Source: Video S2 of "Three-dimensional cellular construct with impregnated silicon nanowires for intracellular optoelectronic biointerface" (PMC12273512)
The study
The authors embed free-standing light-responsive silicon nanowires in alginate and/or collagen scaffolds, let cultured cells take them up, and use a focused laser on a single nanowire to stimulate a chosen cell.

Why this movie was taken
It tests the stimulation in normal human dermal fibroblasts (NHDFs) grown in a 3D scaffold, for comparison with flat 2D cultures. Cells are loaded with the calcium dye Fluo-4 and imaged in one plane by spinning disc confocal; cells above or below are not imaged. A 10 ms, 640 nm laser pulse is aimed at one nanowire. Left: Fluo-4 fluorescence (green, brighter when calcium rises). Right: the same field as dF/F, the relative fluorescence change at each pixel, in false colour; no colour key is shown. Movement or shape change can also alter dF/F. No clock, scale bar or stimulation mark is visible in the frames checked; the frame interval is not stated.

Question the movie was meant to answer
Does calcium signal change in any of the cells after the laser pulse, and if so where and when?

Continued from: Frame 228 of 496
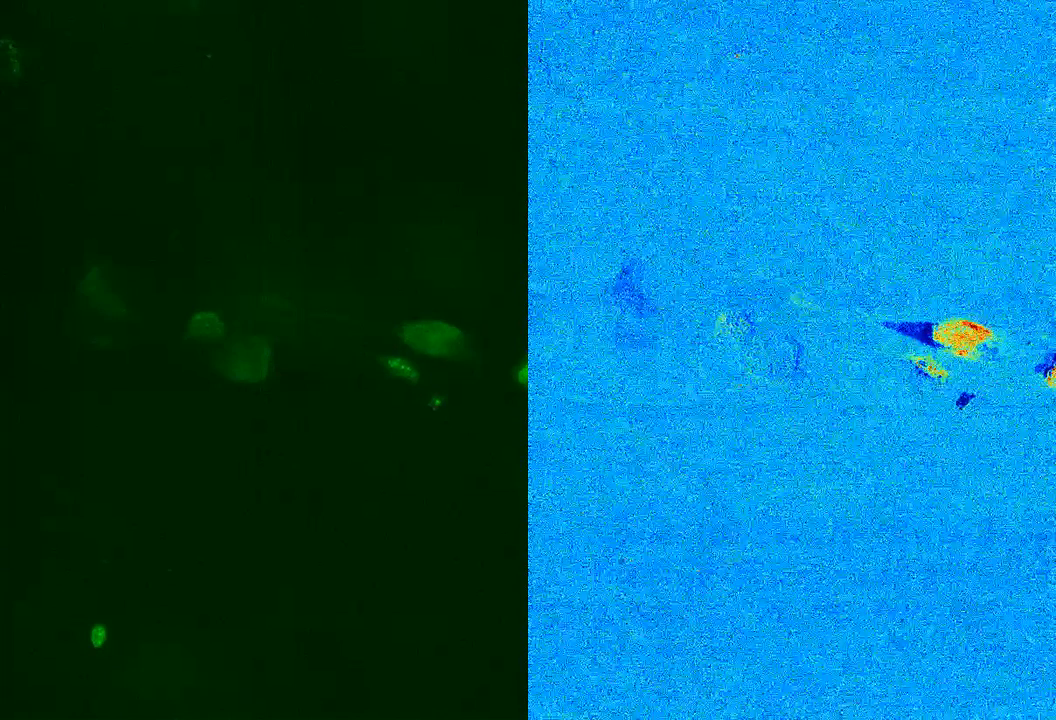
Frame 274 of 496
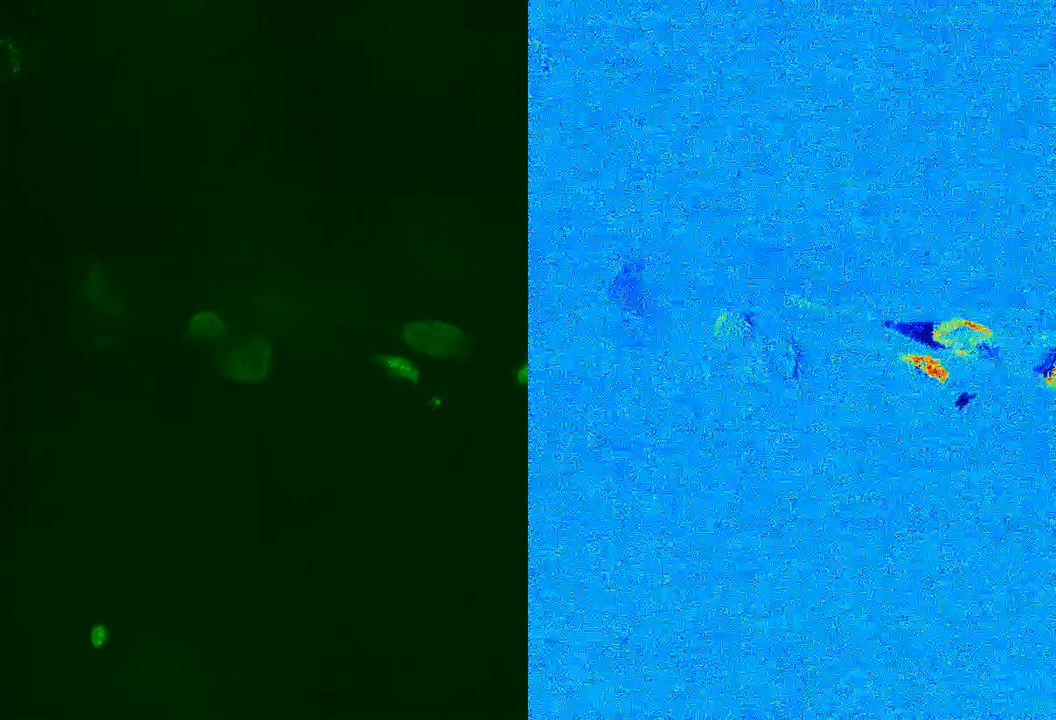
The spindle-shaped fibroblast has nearly finished clearing calcium from the middle of its body, without a second rise. The centre falls gradually toward baseline dF/F, leaving a raised rim that is strongest along the upper margin. Pumps near the membrane would not be expected to leave calcium highest there, so the rim more likely marks edges that bulged as the taper drew in. The base of the process stays below baseline, consistent with a lasting shape change.

The larger granular body beneath the spindle gains signal, mostly in the first half of this interval and more slowly afterwards. Its Fluo-4 now fills the space between granules and extends into its tip, so it also covers a larger area. This strengthens the case for a delayed cytosolic calcium rise, perhaps triggered by ATP from the spindle, but dye escaping from organelles, or the cell shifting into focus, could look the same. The distant isolated granular body is unchanged, which argues against a field-wide cause, and the smaller granular body nearby dims instead.

The touching pair still shows only edge mottling.

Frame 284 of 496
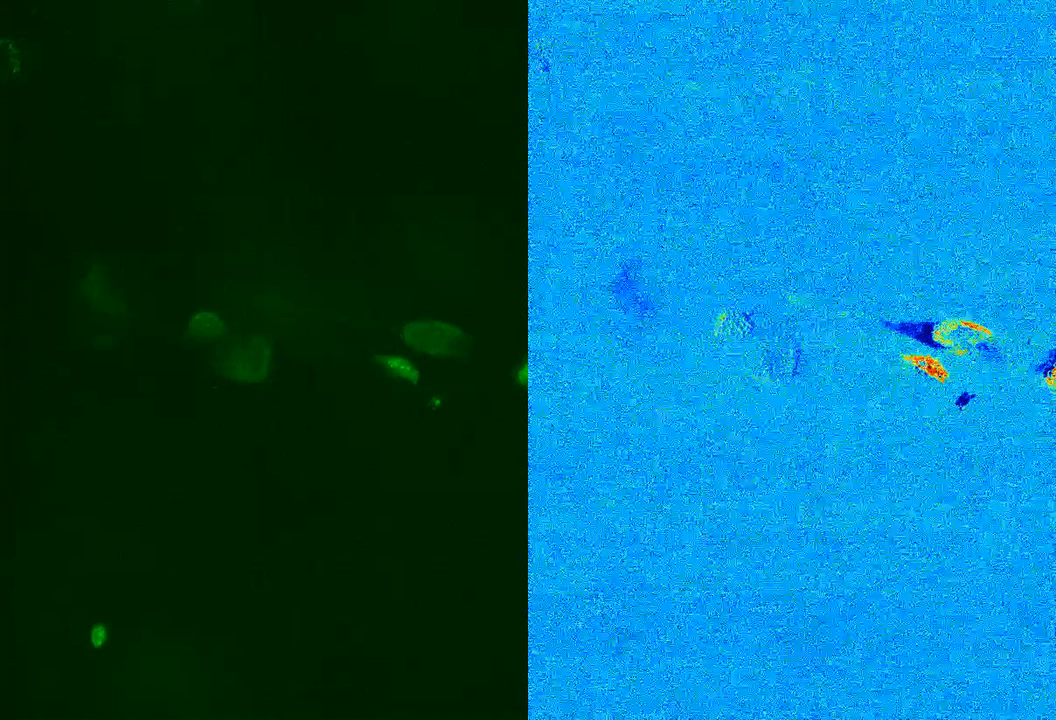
The spindle-shaped fibroblast is now close to a new steady state: the middle of its body keeps only about a tenth of its peak rise and no second calcium wave begins, so removal has nearly caught up with release and entry. A raised margin persists along the upper side and more thinly along the lower side, while the base of the process and the blunt tip sit below baseline. Gain on both flanks with loss at both ends is what a cell that has shortened and rounded would produce, better than a body that has simply slid sideways. The unchanged deficit at the base of the process suggests that the taper has stopped drawing in, without yet spreading out again.

The larger granular body beneath the spindle holds its raised signal, with at most a slight gain. A sustained plateau could mean continued calcium entry or poor clearance in a stressed cell, but lasting dye redistribution or refocusing would also persist. The touching pair shows only flickering mottling and edge dips, so it still gives no sign of a cell-wide response.

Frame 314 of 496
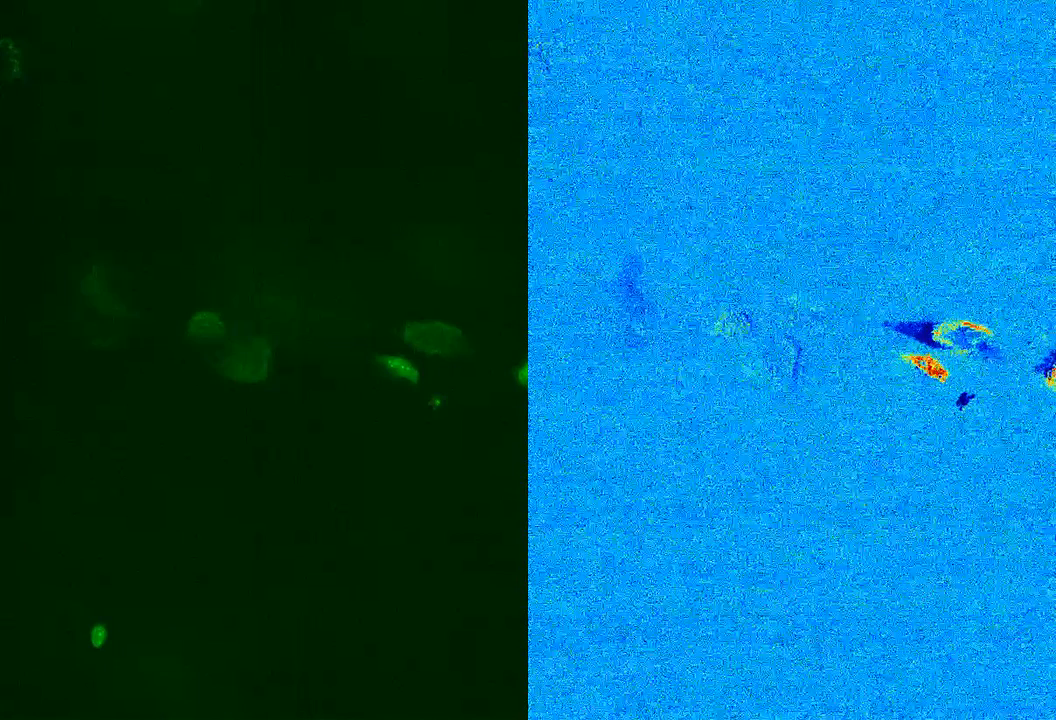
The spindle-shaped fibroblast has essentially finished its calcium response and is holding a new resting state. The middle of its body settles at baseline dF/F with no second rise, so uptake and extrusion again balance release and entry. What remains is a thin, raised upper margin and the deficits at the base of the process and beneath the blunt end. These hold still after the interior has recovered, as expected of a cell that has kept its altered shape or position. Sustained actomyosin tension or slow remodelling against the gel could delay its return, but a lasting focus or gel shift would look the same.

The granular body beneath it keeps its raised signal without clear gain or decline. Such a long plateau resembles impaired calcium clearance or redistributed dye more than a brief ATP-evoked transient, though sustained entry remains possible.

The larger cell of the touching pair keeps a narrow dip along its spindle-facing edge, consistent with slight displacement. Neither cell of the pair shows a cell-wide rise.

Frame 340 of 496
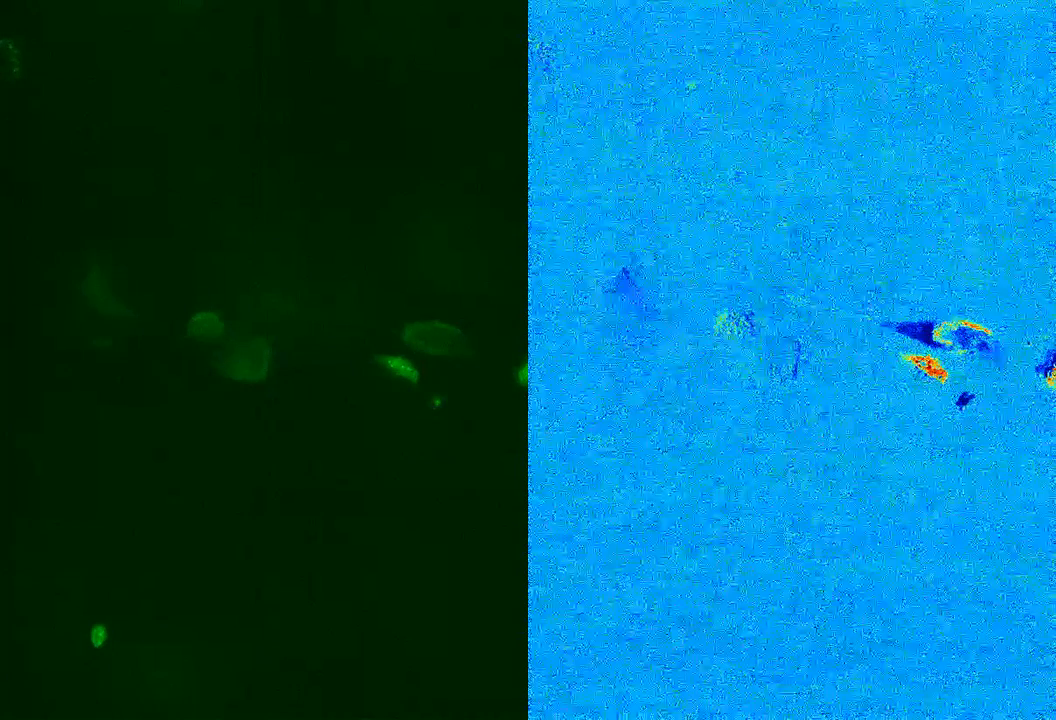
The spindle-shaped fibroblast stays recovered from its calcium response, but its body is now dimming slightly past its starting level. Below-baseline dF/F spreads gradually from the lower side of the blunt end into the middle, so "settled at baseline" was a little early. A true calcium undershoot is possible if pumps remain stimulated, but resting Fluo-4 is already dim and leaves little room to fall. Thinning of the body, a focus shift, or dye lost from this cell is more likely. Field-wide bleaching fits poorly, since the touching pair shows no matching loss. The raised upper margin and the deficit at the base of the process persist, so the altered shape or position has not reversed.

The granular body beneath it holds its plateau, still favouring poor calcium clearance or redistributed dye over a brief transient. The touching pair keeps only its faint mottling and edge dip, with no cell-wide calcium rise.

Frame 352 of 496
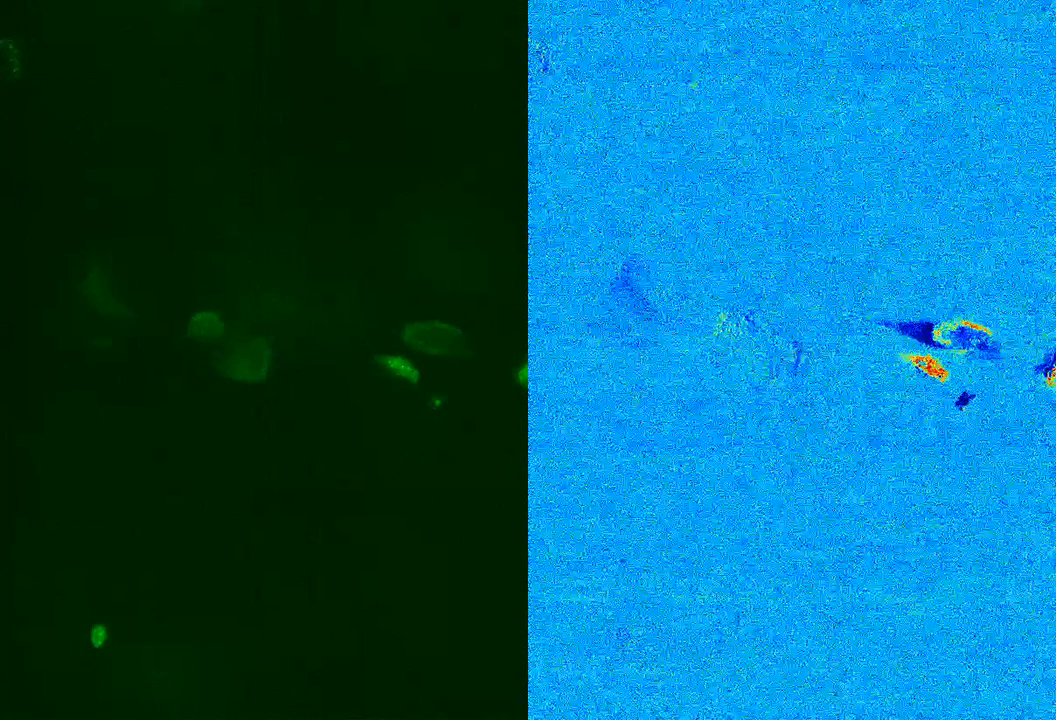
The spindle-shaped fibroblast remains recovered from its calcium wave, with release and removal apparently balanced and no second rise. The below-baseline dF/F in the middle and blunt end of its body persists and deepens slightly. The stretch is too short to tell whether the dimming is ending. A loss that lingers like this fits thinning, a focus shift or lost dye better than a passing calcium undershoot, which should refill toward rest as the pumps slow. The raised upper margin and the deficit at the base of the process also hold, so the cell has not spread back to its earlier shape.

The larger granular body beneath it keeps its raised signal without oscillating, which adds no evidence for repeated store release but still cannot separate poor calcium clearance from redistributed dye. The touching pair shows only flickering mottling and its edge dip, so any response still has not visibly spread to it.

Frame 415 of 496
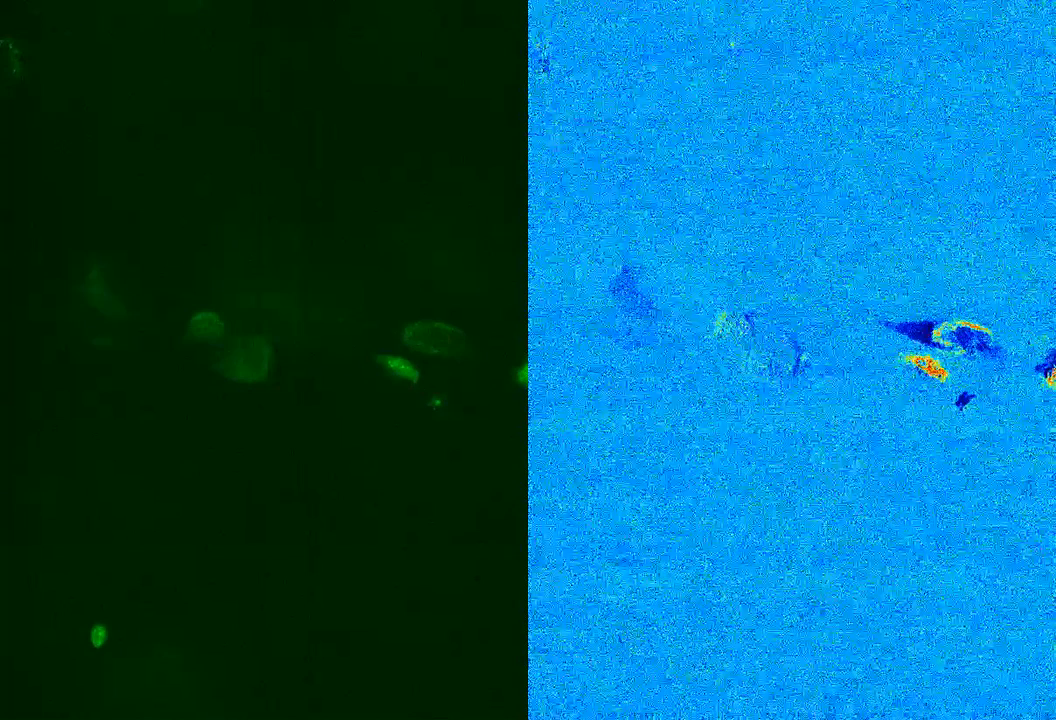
The spindle-shaped fibroblast stays without a second calcium wave, so its stores and pumps are probably back in balance, or too little drive remains to restart release. Its interior nevertheless keeps dimming: the below-baseline dF/F through its middle and blunt end deepens by about half, while the thin raised rim and the deficit at the base of the process hold. A slow, one-way loss inside a fixed outline favours dye leaving the cell, or thinning or defocus, over an active calcium undershoot.

The larger granular body beneath it has begun a slow decline, giving up about a sixth of its rise. If the rise was calcium, the cell is starting to clear it; dye loss or a focus change would also fit.

In the touching pair, the smaller cell keeps a faint rise on the side away from the spindle and a dip on the side facing it, because it has stayed displaced outward. Such a fixed, two-sided pattern is not calcium passed on from the spindle.

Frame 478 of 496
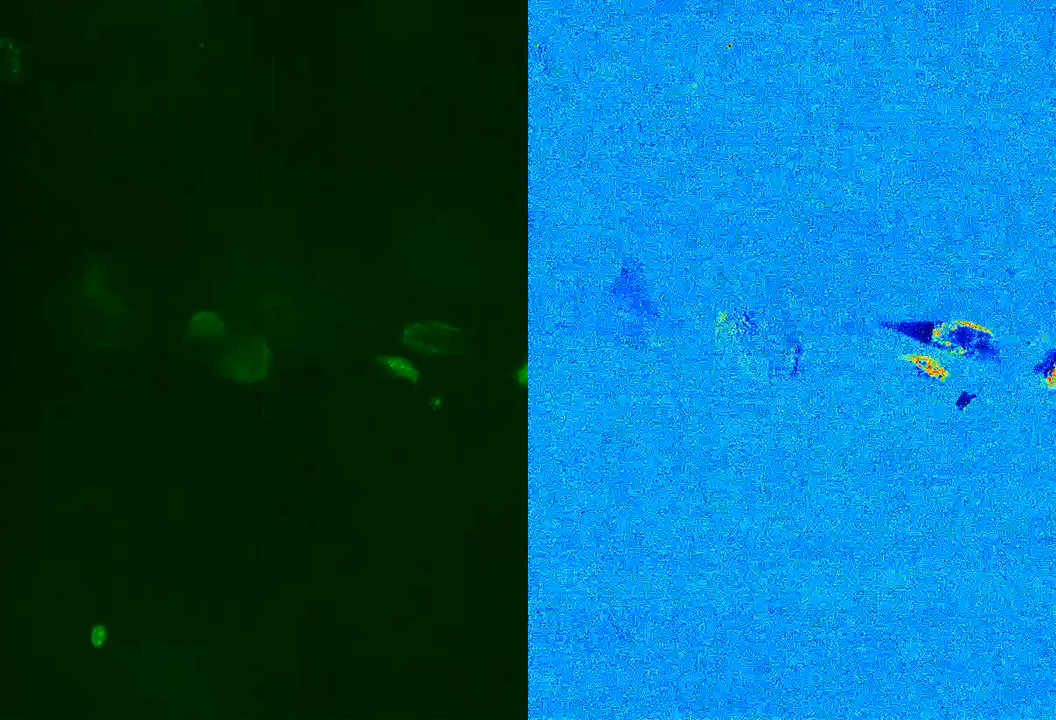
The larger granular body beneath the spindle goes on losing its raised signal, and by now about two fifths of its rise is gone. Its dF/F falls gradually to more intermediate levels and covers a narrower strip, and in Fluo-4 the glow between its granules thins. If the rise was calcium, this cell is slowly clearing it, which makes a complete failure of its pumps less likely. Dye loss, or a small shift in shape or focus, could also account for both the fading and the narrowing.

The spindle-shaped fibroblast starts no second wave. The interior of its body dims a little further below its starting level, leaving a brighter, granular rim that may be organelles holding dye after the cytosol has lost some. Its raised upper margin and dark process base persist, so it has not returned to its original shape, focus or dye content. The touching pair keeps the same edge rises and dips, with no cell-wide rise: the spindle's wave still has no visible follower there.

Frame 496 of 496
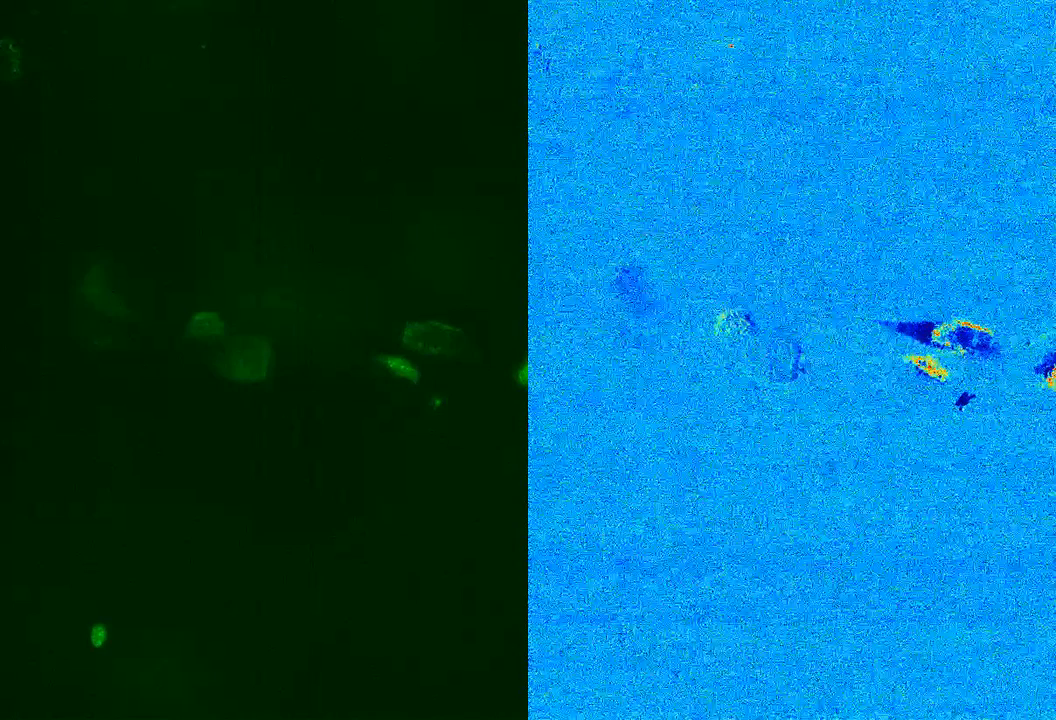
The spindle-shaped fibroblast ends the movie without a second calcium wave. Its below-baseline body, raised upper margin and dark process base persist, so calcium has recovered but the cell has not regained its original shape, focus or dye content. The larger granular body beneath it keeps roughly half its rise and is still easing, so the movie ends before showing whether it recovers fully. The smaller granular body ends at about half its starting signal.

In the touching pair, the smaller cell keeps its faint rise away from the spindle, while a faint below-baseline outline comes and goes around the larger one. Outlines without a filled interior fit the pair's lasting displacement away from the spindle, not calcium release.

Only the spindle shows a clear calcium wave, starting at frame 83, crossing the cell quickly and clearing slowly. The larger granular body's later rise is an ambiguous second candidate. Because two other movies of the study also respond first at their 51st distinct image, a laser-triggered response is likely, though no pulse mark proves it and the targeted nanowire cannot be seen.

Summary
Fibroblasts keep cytosolic calcium low by pumping it out of the cell and into the endoplasmic reticulum; opening channels in either membrane reverses this quickly. Here the cells rested until frame 83, when Fluo-4 brightened within one imaging step across the tapered half of the spindle-shaped fibroblast. By about frame 100 the rise had crossed the wide body, and a weaker one ran outward along the thin process. The front slowed as it advanced, which fits calcium spreading from a site in the tapered half, perhaps assisted by IP3 receptors, better than a steadily self-renewing wave.

Fluo-4 in the body peaked near frame 140 without saturating, had lost half its rise by about 215 and returned to baseline by about 314. Such a long tail suggests continued entry or slow removal. Meanwhile the tapered side emptied and never refilled, and the cell became shorter and rounder. Neighbours on both sides moved away from it, starting with the wave, by about 4–6% of its width, while a distant body stayed put. This suggests that the spindle lost its hold and the gel recoiled. The larger granular body beneath it brightened from about frame 215 to 325, then lost about half of that rise by the end. A smaller one lost about half its signal from frame 83 on.

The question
Answered for this plane. Calcium clearly rises in one cell: the spindle shows a cell-shaped Fluo-4 and dF/F increase from frame 83. Its interior brightens while its outline barely shifts at onset, so movement cannot explain it. The larger granular body's later rise is ambiguous. The touching pair shows only displacement, so spread between cells is not established.

The laser is the likely cause. Frame 83 is the 51st distinct image, because many movie frames are repeats, and two other movies of the study also first respond at exactly their 51st. No pulse or target is marked, however, and the frame interval is unknown, so the delay in seconds and the entry site cannot be given. Cells outside this plane are untested.

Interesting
1. The tapered side empties while the body is still bright, and neighbours move outward, not inward. Calcium-driven retraction with loss of adhesion could do this; contraction that still gripped the gel would tow them inward. In the study's other sparse-field movie, non-responding cells barely move. Fairly sure of the movement, moderately sure of released tension. Test: track beads in the gel with a membrane marker in z-stacks, with and without blebbistatin.

2. The spindle's interior falls below its starting level by frame 340 and keeps dimming, leaving a granular rim. This could mean dye leaking through a damaged membrane while organelles keep theirs, or thinning or defocus. In laser-wounded MCF7 cells, calcium peaks when the hole closes and is then cleared [PMC7895973]; the slow rise and recovery here would allow a small leak that sealed. Low confidence. Test: add propidium iodide, co-load a calcium-insensitive dye, and check viability hours later.

3. The larger granular body brightens long after the wave, filling between its granules, whereas the distant granular body does not change. In the other sparse-field movie a second cell also brightens late and then partly fades. It may be a stressed cell answering ATP from the spindle, or dye escaping organelles or refocusing. Low confidence. Test: repeat with apyrase or P2 receptor blockers, using a ratiometric or genetically encoded cytosolic sensor.

